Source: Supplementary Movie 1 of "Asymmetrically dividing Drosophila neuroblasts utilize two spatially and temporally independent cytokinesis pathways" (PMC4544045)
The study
The authors film neuroblasts, the neural stem cells of the fly, in intact brains dissected from third-instar larvae. They ask how the mitotic spindle and cortical polarity cues each contribute to cytokinesis, and where Survivin, a component of the chromosomal passenger complex, fits in.

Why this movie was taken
It is part of the basic description of Survivin in a wild-type, untreated neuroblast. Green is Survivin::GFP. White is Sqh::mCherry, the tagged regulatory light chain of non-muscle Myosin II, used as the cortex marker. The caption describes a merged movie on the left and a Survivin-only movie on the right, but the frames seen here show only one merged panel. Spinning disc confocal, one frame every 30 s, 24 frames, clock (h:mm:ss) from 0:00:00 to 0:11:30. Scale bar 5 µm. The paper does not say what the scattered bright white spots are; other cells of the brain surround the filmed neuroblast. Apical and basal sides are not labelled.

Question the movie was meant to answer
Where is Survivin in the neuroblast over the course of division, and how does its position relate to Myosin at the cortex?

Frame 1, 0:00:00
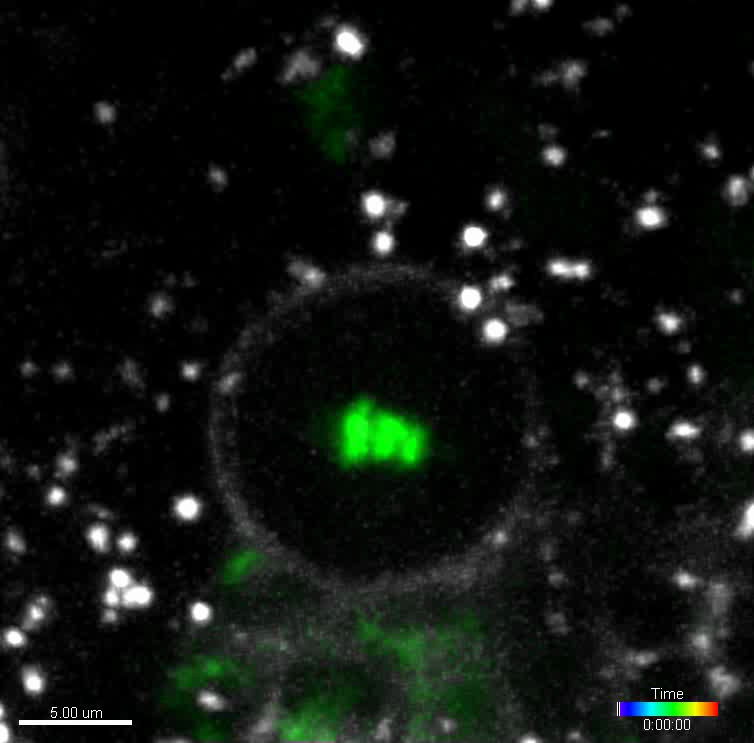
The large round cell is a neuroblast, a neural stem cell that divides unequally: it renews itself and buds off a small ganglion mother cell, with polarity proteins at the apical cortex and fate determinants at the basal cortex. Survivin belongs to the chromosomal passenger complex with Aurora B, INCENP and Borealin. In other dividing cells this complex corrects kinetochore attachments at centromeres, then moves to the central spindle at anaphase and helps specify the furrow. Myosin II, reported by Sqh::mCherry, supplies the contractile force. In fly neuroblasts, known work shows that polarity cues also bias cortical myosin toward the basal side, so the movie can show whether Survivin stays with the spindle or also joins myosin at the cortex.

The neuroblast is now in mitosis before anaphase, probably late prometaphase or metaphase. It has rounded to about 14 µm across, and Survivin is concentrated in one compact, lumpy band about 4 µm long near the cell centre, as expected for clustered centromeres; the chromosomes themselves are unlabelled. Myosin forms a faint ring around the whole cortex, with no furrow and no detectable Survivin there. If the band is a metaphase plate seen edge-on, the spindle should lie across its short axis, but which pole is basal cannot yet be told.

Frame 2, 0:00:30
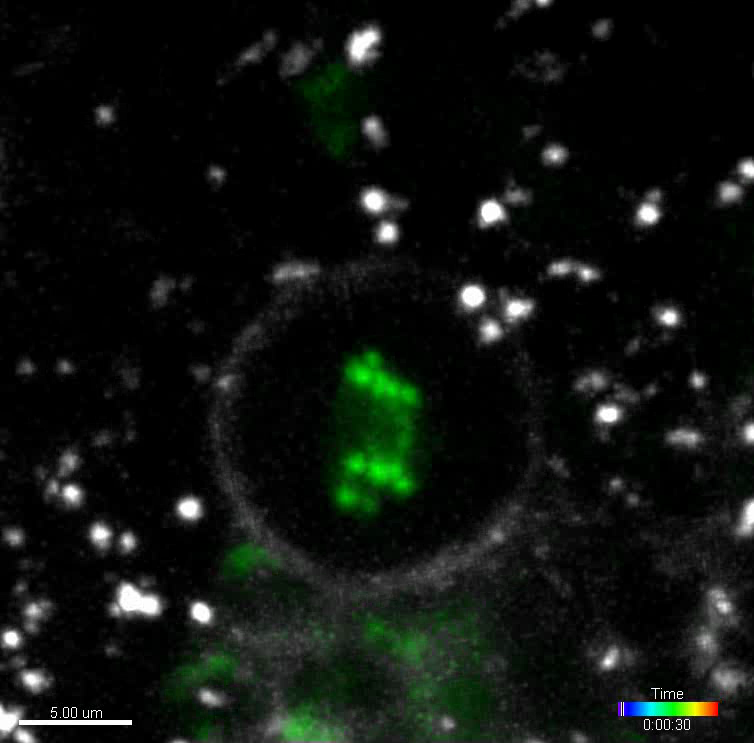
The neuroblast has entered anaphase: its single Survivin band has split into two ragged rows about 4 µm apart, moving toward opposite poles along the axis predicted from the plate. This supports metaphase, or the very first moment of anaphase, in the previous frame. Separase has presumably cut the cohesin holding sister chromatids together, freeing spindle forces to pull them apart.

Survivin is caught partway through its relocation. Bright foci still travel with the two sets, probably at or near centromeres, while a weaker haze and a lateral streak now fill the gap between them. In other cells, falling Cdk1 activity lets the passenger complex load onto midzone microtubules, and this is probably the start of that transfer.

The cortex is still round, unfurrowed and without detectable Survivin, but its myosin is already becoming uneven. The upper cortex has lost about half its myosin signal while the lower cortex has kept its own, so apical clearing has probably begun. In other fly neuroblasts apical myosin disappears about 20 s after anaphase onset (PMC5680339), which fits this timing and makes the upper side the probable apical pole.

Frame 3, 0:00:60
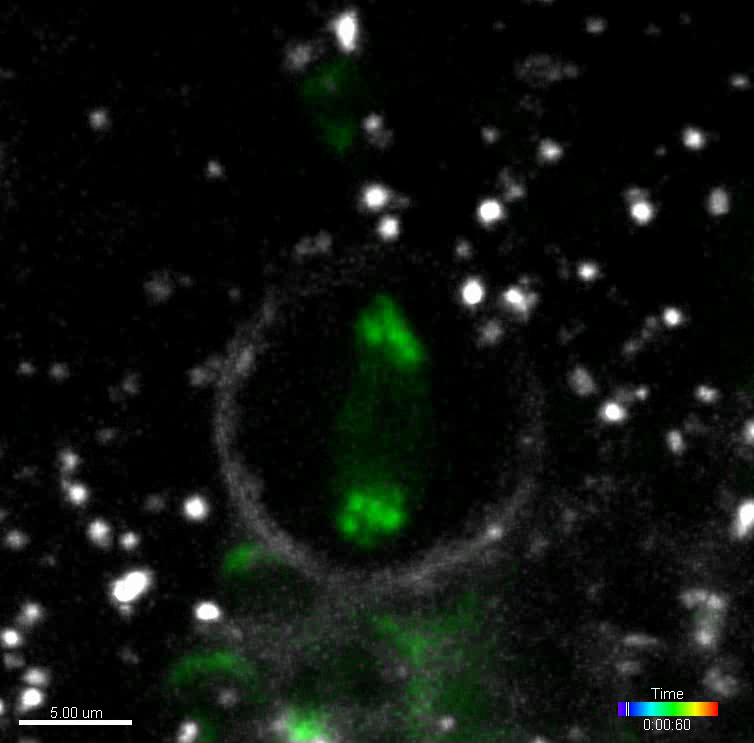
The neuroblast is pulling its sister chromatids apart quickly: the two Survivin-marked sets have gone from about 4 to 8 µm apart in 30 s, nearing opposite ends of the cell. Kinetochore fibre shortening (anaphase A) and spindle elongation (anaphase B) probably both contribute, but with the spindle poles unlabelled the movie cannot separate them.

Survivin has not yet gathered into a midzone band. Much of it still rides in foci with the chromatid sets, while the haze between them has stretched and dimmed, and the lateral streak has gone. Probably a small pool sits along the lengthening interpolar microtubules, or is still diffuse, before it concentrates.

Myosin has drained further from the upper cortex, while the flanks and lower cortex keep a clear band. As it thins, the apical cortex bulges outward by a little over 1 µm, while the basal cortex stays in place. A cortex stripped of myosin is probably softer and yields to pressure from the rest of the cell; in fly neuroblasts such biased expansion is known to help make the daughters unequal (PMC5680339). There is still no furrow and no detectable cortical Survivin, so this myosin asymmetry appears without visible Survivin enrichment at the cortex.

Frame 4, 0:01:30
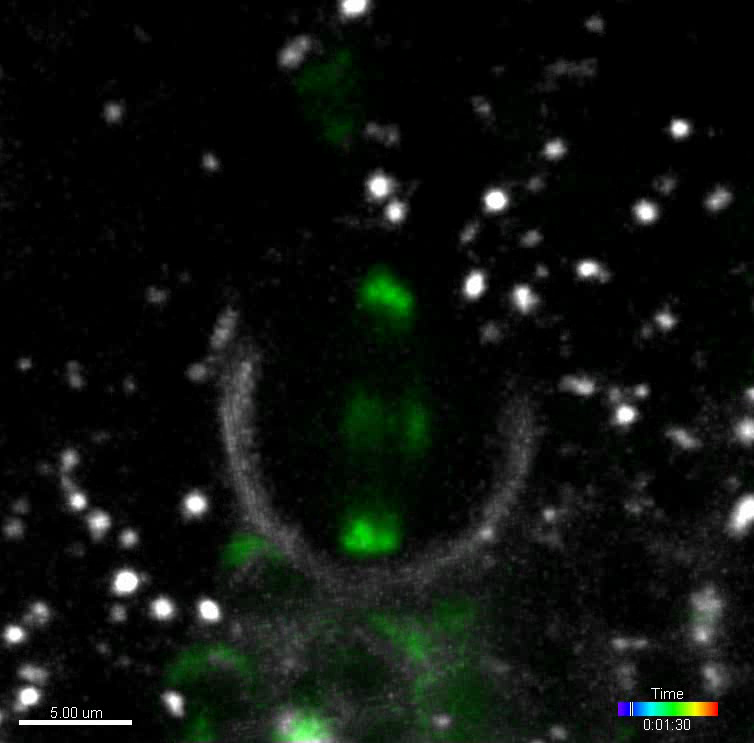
The neuroblast is now building its central spindle while myosin withdraws from the apical half of the cortex. Survivin has gathered into two faint patches side by side, about midway between the chromatid sets, where only stretched haze was seen before. They probably mark passenger complex loading onto bundles of overlapping interpolar microtubules. Most visible Survivin still sits with the chromatid sets, which are now more compact, so the transfer is incomplete. The sets are about 10.5 µm apart, having gained roughly 3 µm compared with 4 µm in the previous interval, so separation is slowing.

Myosin now forms an open cup, clearly denser along the flanks and weaker at the basal pole, with almost none detectable over the upper cortex. The faint apical edge has bulged farther, to about 2.3 µm beyond its metaphase position, so the cell lengthens on the side that lost myosin. The flanks have straightened and already lie about 1 µm closer together at midzone level, so narrowing has probably begun, although there is no notch. The midzone patches lie 3–4 µm inside the cortex, and no Survivin is detectable alongside the myosin, so the two still occupy separate places.

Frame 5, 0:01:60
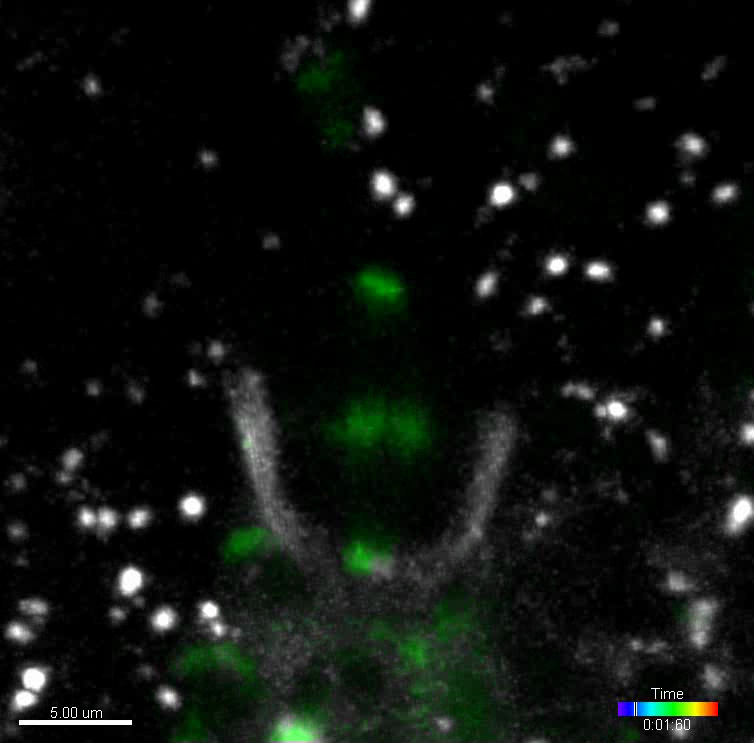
The neuroblast is narrowing faster at its flanks while Survivin shifts onto the central spindle. The two midzone patches have brightened and nearly merged into a band about 4.5 µm wide, and both chromatid-associated pools, especially the basal one, look smaller. This fits continued transfer of the passenger complex to overlapping microtubules, although focus drift could exaggerate the basal loss. The chromatid sets gained only about 1.3 µm, so anaphase separation is nearly finished.

Myosin has brightened further into two dense flank bands, by roughly 40%, while the basal pole keeps only the weak band it had before. In other fly neuroblasts, myosin enriches laterally after apical clearing and before the basal cortex clears (PMC5680339); this cell appears to be at that middle step, which probably focuses contractility toward the future furrow. The flanks are now straight, slope inward toward the basal side, and lie nearly 2 µm closer together at midzone level, still without a sharp notch.

Survivin's midzone band is still about 2 µm from the cortex. One tiny speck on a flank is too isolated to count as cortical recruitment.

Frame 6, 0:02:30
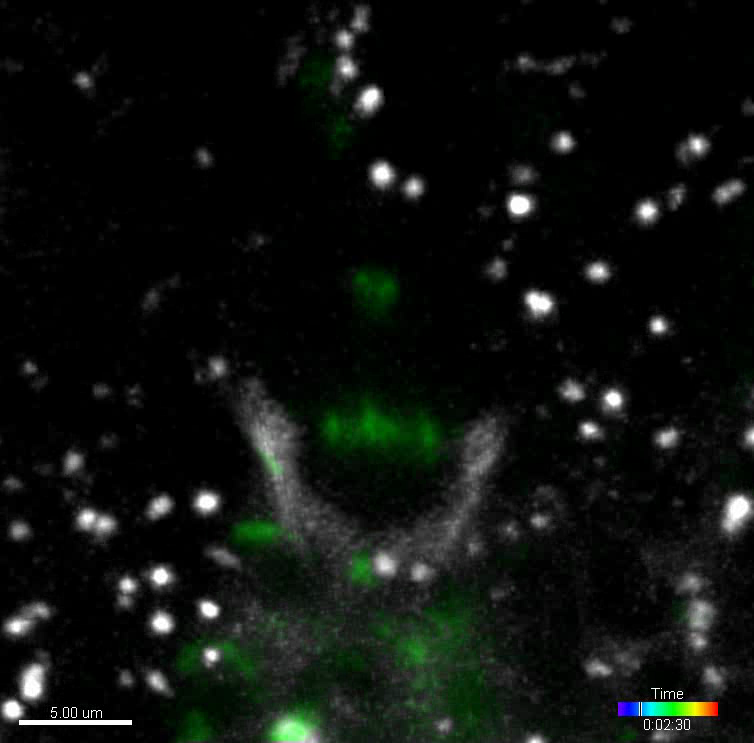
The neuroblast has begun to furrow, and its central spindle is now almost within reach of the contracting cortex. At midzone level the myosin-rich flanks have closed from about 9 to 7 µm, and both now lean inward from the apical side, the left one with a thicker inner bulge. Myosin contractility is probably driving this ingression.

Survivin's midzone band has widened to about 5.5 µm and resolved into roughly three clumps, probably separate bundles of overlapping microtubules. Its gap to the cortex is now only about 1 µm on each side, through band growth as well as cortical movement. The apical chromatid pool has dimmed, consistent with continued transfer.

The flank speck has become a short streak that moved inward with the cortex, making local Survivin recruitment more plausible; however, it is one-sided and outermost in the myosin band, so a neighbouring cell could be its source.

Hazy myosin connects the flanks basally and has spread toward the midzone. The basal chromatid set can be followed from frame to frame and has dimmed together with the apical one; the two are now about 12.5 µm apart. Because this set lies at the haze's outer edge, the haze is probably not just the cortex of the basal pole, and may include the neck of the forming small daughter or myosin moving toward the furrow.

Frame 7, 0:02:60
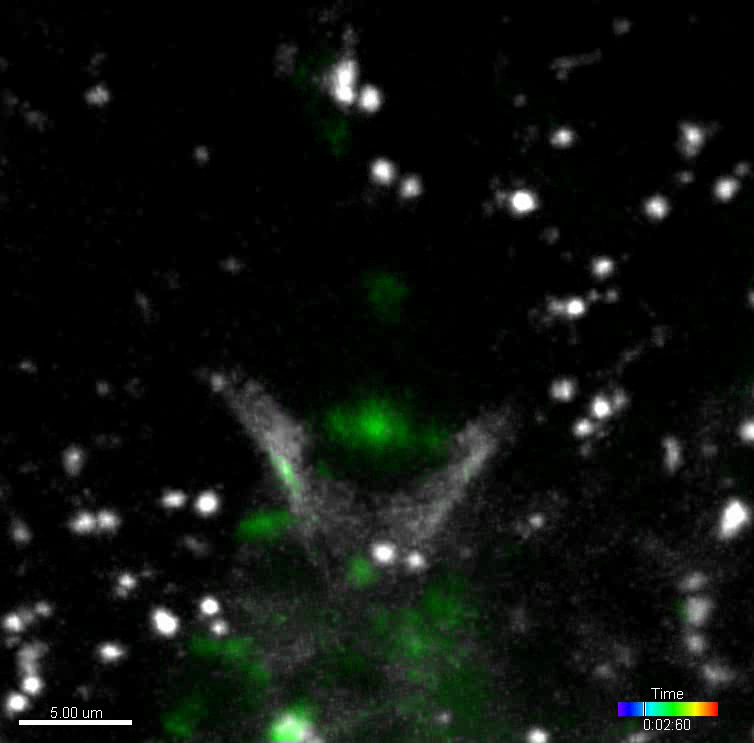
The neuroblast is deepening its furrow, and Survivin now probably joins myosin at the cortex. The streak in the myosin-rich left flank has brightened and moved inward with it, while a much fainter Survivin signal has appeared in the opposite flank. Such paired signals weaken the neighbouring-cell explanation and favour recruitment to the furrow cortex, although the second signal is near the detection limit.

The flanks converge mostly basal to the midzone band: their inner edges close by roughly 1.5 µm there, against about 0.5 µm beside the band, giving a V-shaped constriction. This fits basally biased contractility. The myosin haze joining them has thickened toward the midzone, perhaps because part of a tilted contractile ring now lies in focus rather than the basal cortex alone.

On the central spindle, Survivin is concentrating into one dominant central clump, probably as microtubule bundles are gathered together, with a dim arm nearly touching the right flank. The apical chromatid pool keeps fading, as expected if transfer continues.

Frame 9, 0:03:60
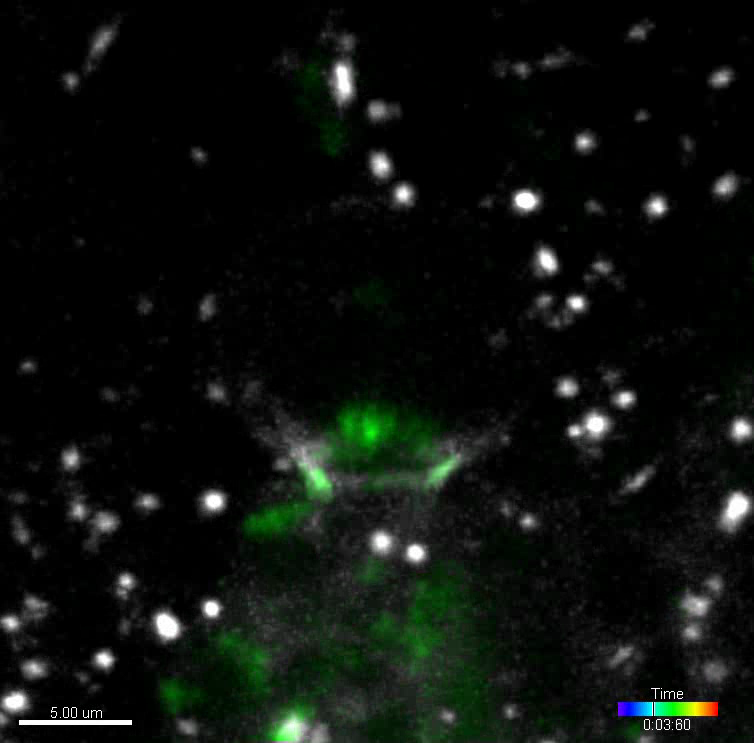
The neuroblast is closing its contractile ring, and Survivin is now clearly part of that cortex as well as the central spindle. Matching Survivin streaks, about 1.5 µm long, have brightened within the densest myosin on both flanks and moved inward with it, from about 8 to 6.5 to 5.5 µm apart. This largely settles the earlier doubt about a neighbouring cell.

Myosin has drained from the upper flanks and the broad basal haze, leaving a thin line between the two streaks, with faint Survivin along it. The line is probably the near or far arc of a slightly tilted ring. The haze could have been that ring compacting, or basal myosin moving into the furrow: in other fly neuroblasts an apically directed flow clears the basal cortex after lateral myosin has built up (PMC5680339). One plane cannot separate these, but the side of the small daughter now has no distinct myosin band, so both poles are cleared.

Survivin's midzone clumps remain a separate pool, their centre about 2 µm apical to the ring, though their edges now reach it. Cortical Survivin could come from the spindle or the cytoplasm; this movie cannot say which. The apical chromatid pool has almost gone, and the presumed basal one has dimmed.

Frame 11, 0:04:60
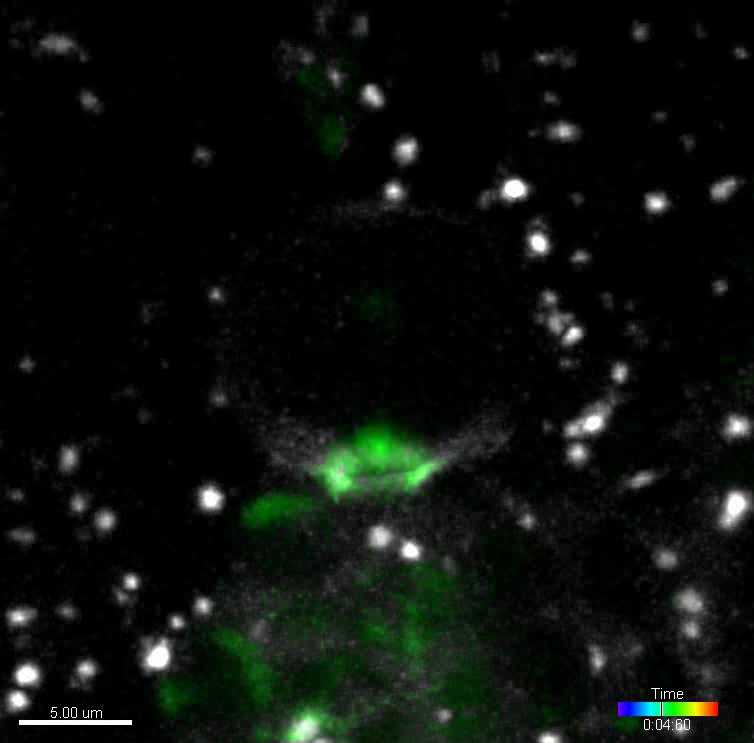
The neuroblast keeps tightening its contractile ring, bringing the central spindle and cortical pools of Survivin together. The paired cortical streaks closed from about 5.5 to 4.5 to 3.6 µm apart over the minute, with no slowing yet, so myosin-driven constriction is probably steady.

Survivin has brightened along the thin myosin line joining the streaks, which supports a tilted ring carrying Survivin around its circumference. The midzone clumps have compacted into a dome whose sides merge with the ring, probably because constriction gathers the microtubule bundles. A narrow dark gap still separates the dome's centre from the nearest arc, so the two pools touch but are not yet one. The dome remains on the apical side of the ring.

Outside the ring, myosin on the neuroblast's shoulders is broader and more diffuse, and a faint apical rim has become clearer. That rim lies about 3 µm beyond the apical cortex's metaphase position, so the future neuroblast has expanded on the side that first lost myosin. The rim may be early myosin return to the daughter neuroblast's cortex, though a small focus shift could contribute.

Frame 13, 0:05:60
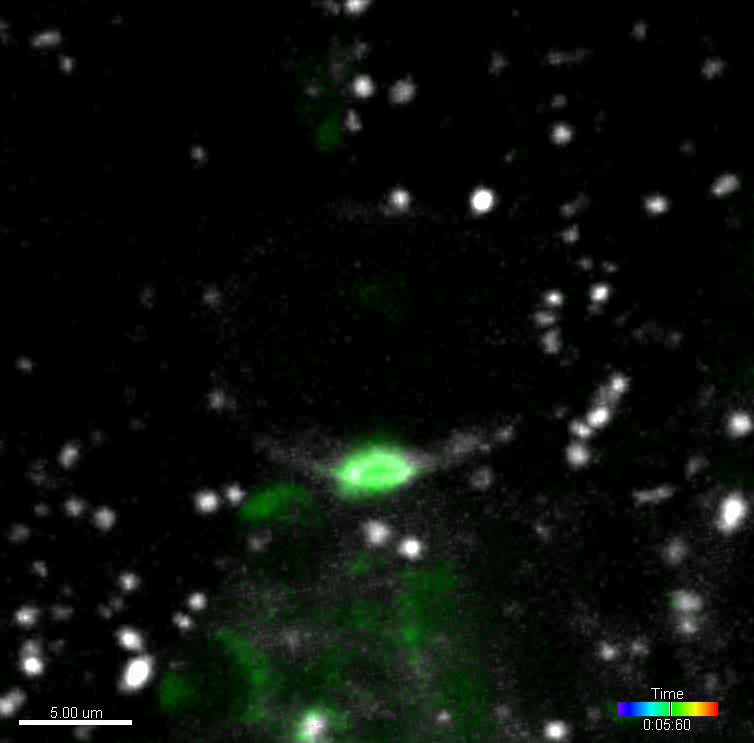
The neuroblast has drawn its contractile ring tightly around the central spindle, so the two Survivin pools no longer resolve as separate structures. Their combined outer width fell from about 5.3 to 4.7 to 3.8 µm over the minute, so constriction shows no sign of slowing.

Myosin and Survivin now trace a complete, flattened oval, with Survivin filling its interior. This strongly supports a tilted ring carrying Survivin all around it. The apical dome has sunk into the oval and the dark gap has gone, probably because the ring is cinching the midzone microtubules into a bundle, a precursor of the midbody. At this resolution, overlap does not prove the pools have merged physically.

Myosin on the shoulders has thinned and lies flatter, as the larger daughter closes off its base. The apical myosin rim is still visible but has dimmed slightly, so any return of myosin there is weak and may be temporary.

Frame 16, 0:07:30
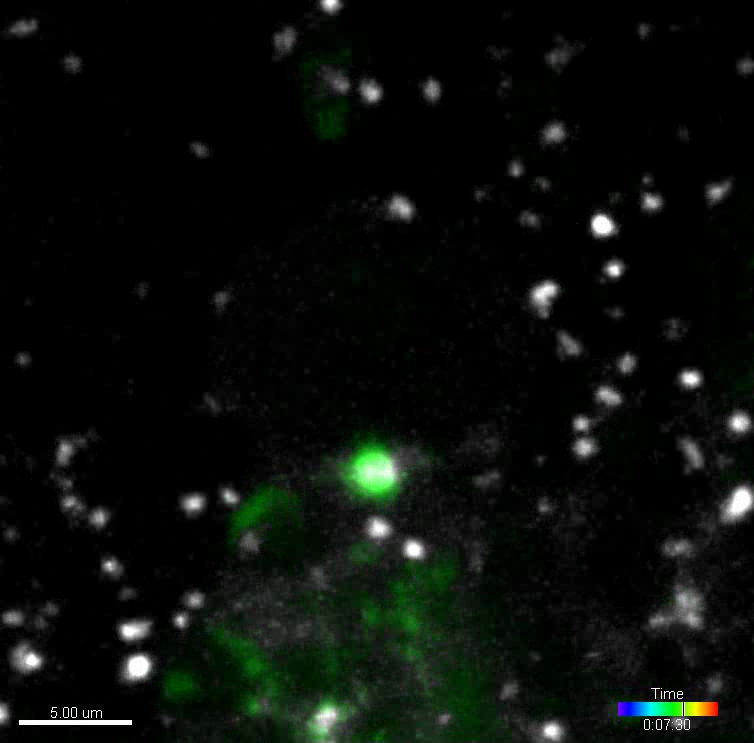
The neuroblast has nearly closed its contractile ring, leaving Survivin and myosin together in a small, round spot between the future neuroblast and ganglion mother cell. The spot's width fell from about 3.8 to 3.1 to 2.6 to 2.3 µm, so constriction is now slowing. The ring is probably meeting resistance from the compacted midzone microtubules, although blur around the bright spot also hides further narrowing. Its oval outline and interior have become indistinguishable, while its extent along the division axis has hardly changed. This suggests a ring collapsing onto the microtubule bundle, the start of the midbody. Survivin remains strongly concentrated there, probably in both the ring and the bundle, with no sign yet that the link has been cut.

Myosin on the shoulders has faded to short, weak traces beside the spot, as their tension presumably relaxes once furrowing is nearly done. The apical rim has faded further, arguing against a lasting return of myosin there. The last apical chromatid-associated Survivin is no longer detectable.

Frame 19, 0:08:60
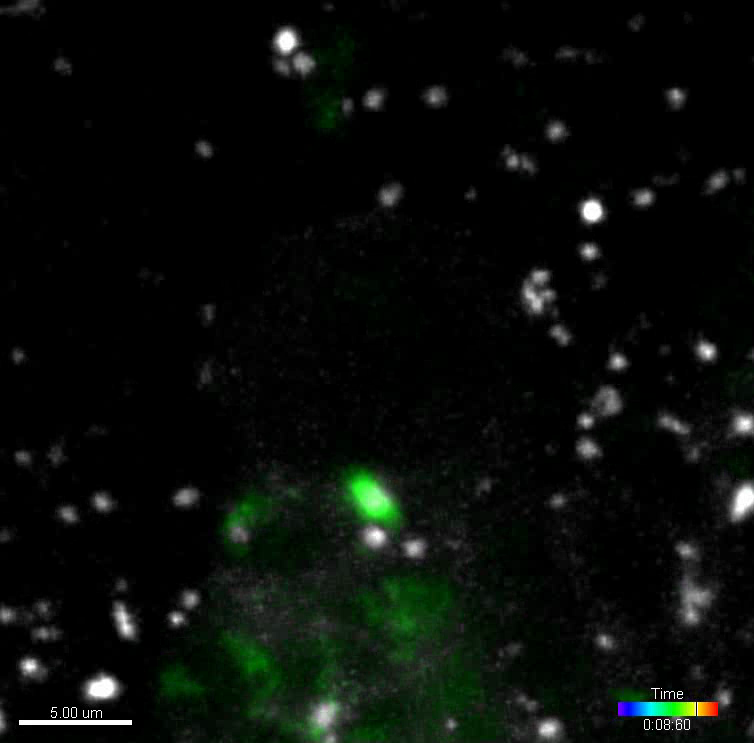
The neuroblast is turning its collapsed ring into an early midbody, the narrow bridge that still joins it to the presumed ganglion mother cell. The round spot has become a slanted ellipse, its width falling from about 2.3 to 1.7 µm as its length grew to about 3 µm. Survivin extends past a central myosin core at both ends. Known midbodies keep the passenger complex on microtubules running out from the ring site, so this probably shows the compacted spindle bundle emerging as the ring shrinks around it. A ring seen at a new angle could look similar, because the long axis lies well off the original division axis.

The bridge also moved basally by about 1.2 µm over the 90 s, in steps that shrank from about 0.5 to 0.3 µm. Landmarks beside it moved the same way by about 0.3 µm, so roughly 0.9 µm is the bridge's own movement, perhaps a push as the larger daughter rounds up. Shoulder myosin has almost disappeared, and the apical rim stays very faint. Survivin remains concentrated in one continuous body, so nothing here shows abscission.

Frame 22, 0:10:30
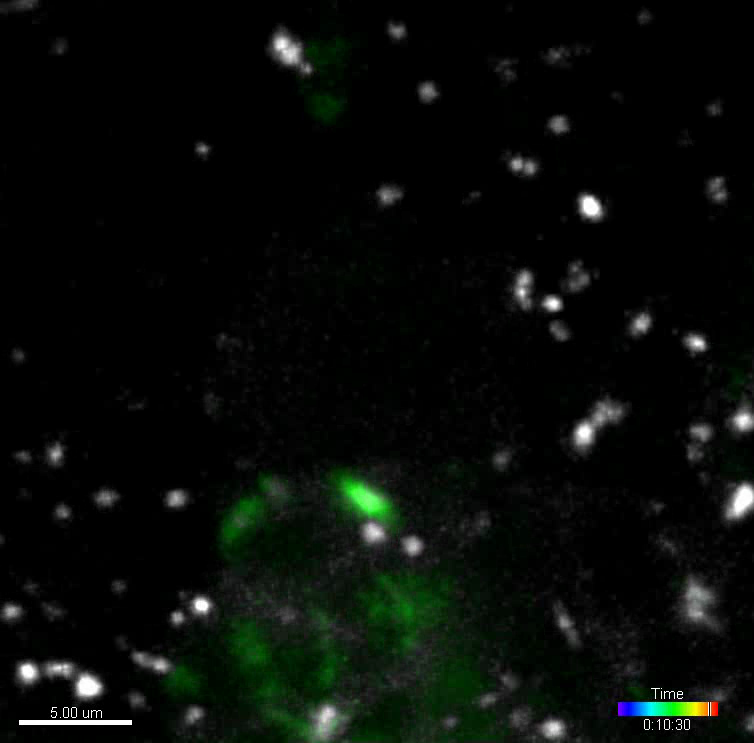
The future neuroblast and its presumed ganglion mother cell remain linked by a maturing midbody, which is thinning and tilting without being cut. The Survivin body narrowed gradually from about 1.7 to 1.2 µm while staying about 3 µm long, and Survivin still extends past a central myosin core at both ends. This favours the compacted microtubule bundle over a ring seen at a new angle, since an edge-on ring that long would be wider than the spot it came from.

The bridge has also swung roughly 10° farther from the original division axis. The daughters are probably bending it as they settle against each other, though I can only infer this because their membranes are barely visible. Its basal drift has stopped, so the push I proposed has ended or was temporary.

The myosin core looks dimmer, perhaps because myosin is leaving now that constriction is nearly done; bleaching or focus could contribute. The apical rim only flickers, so myosin shows no lasting return there.

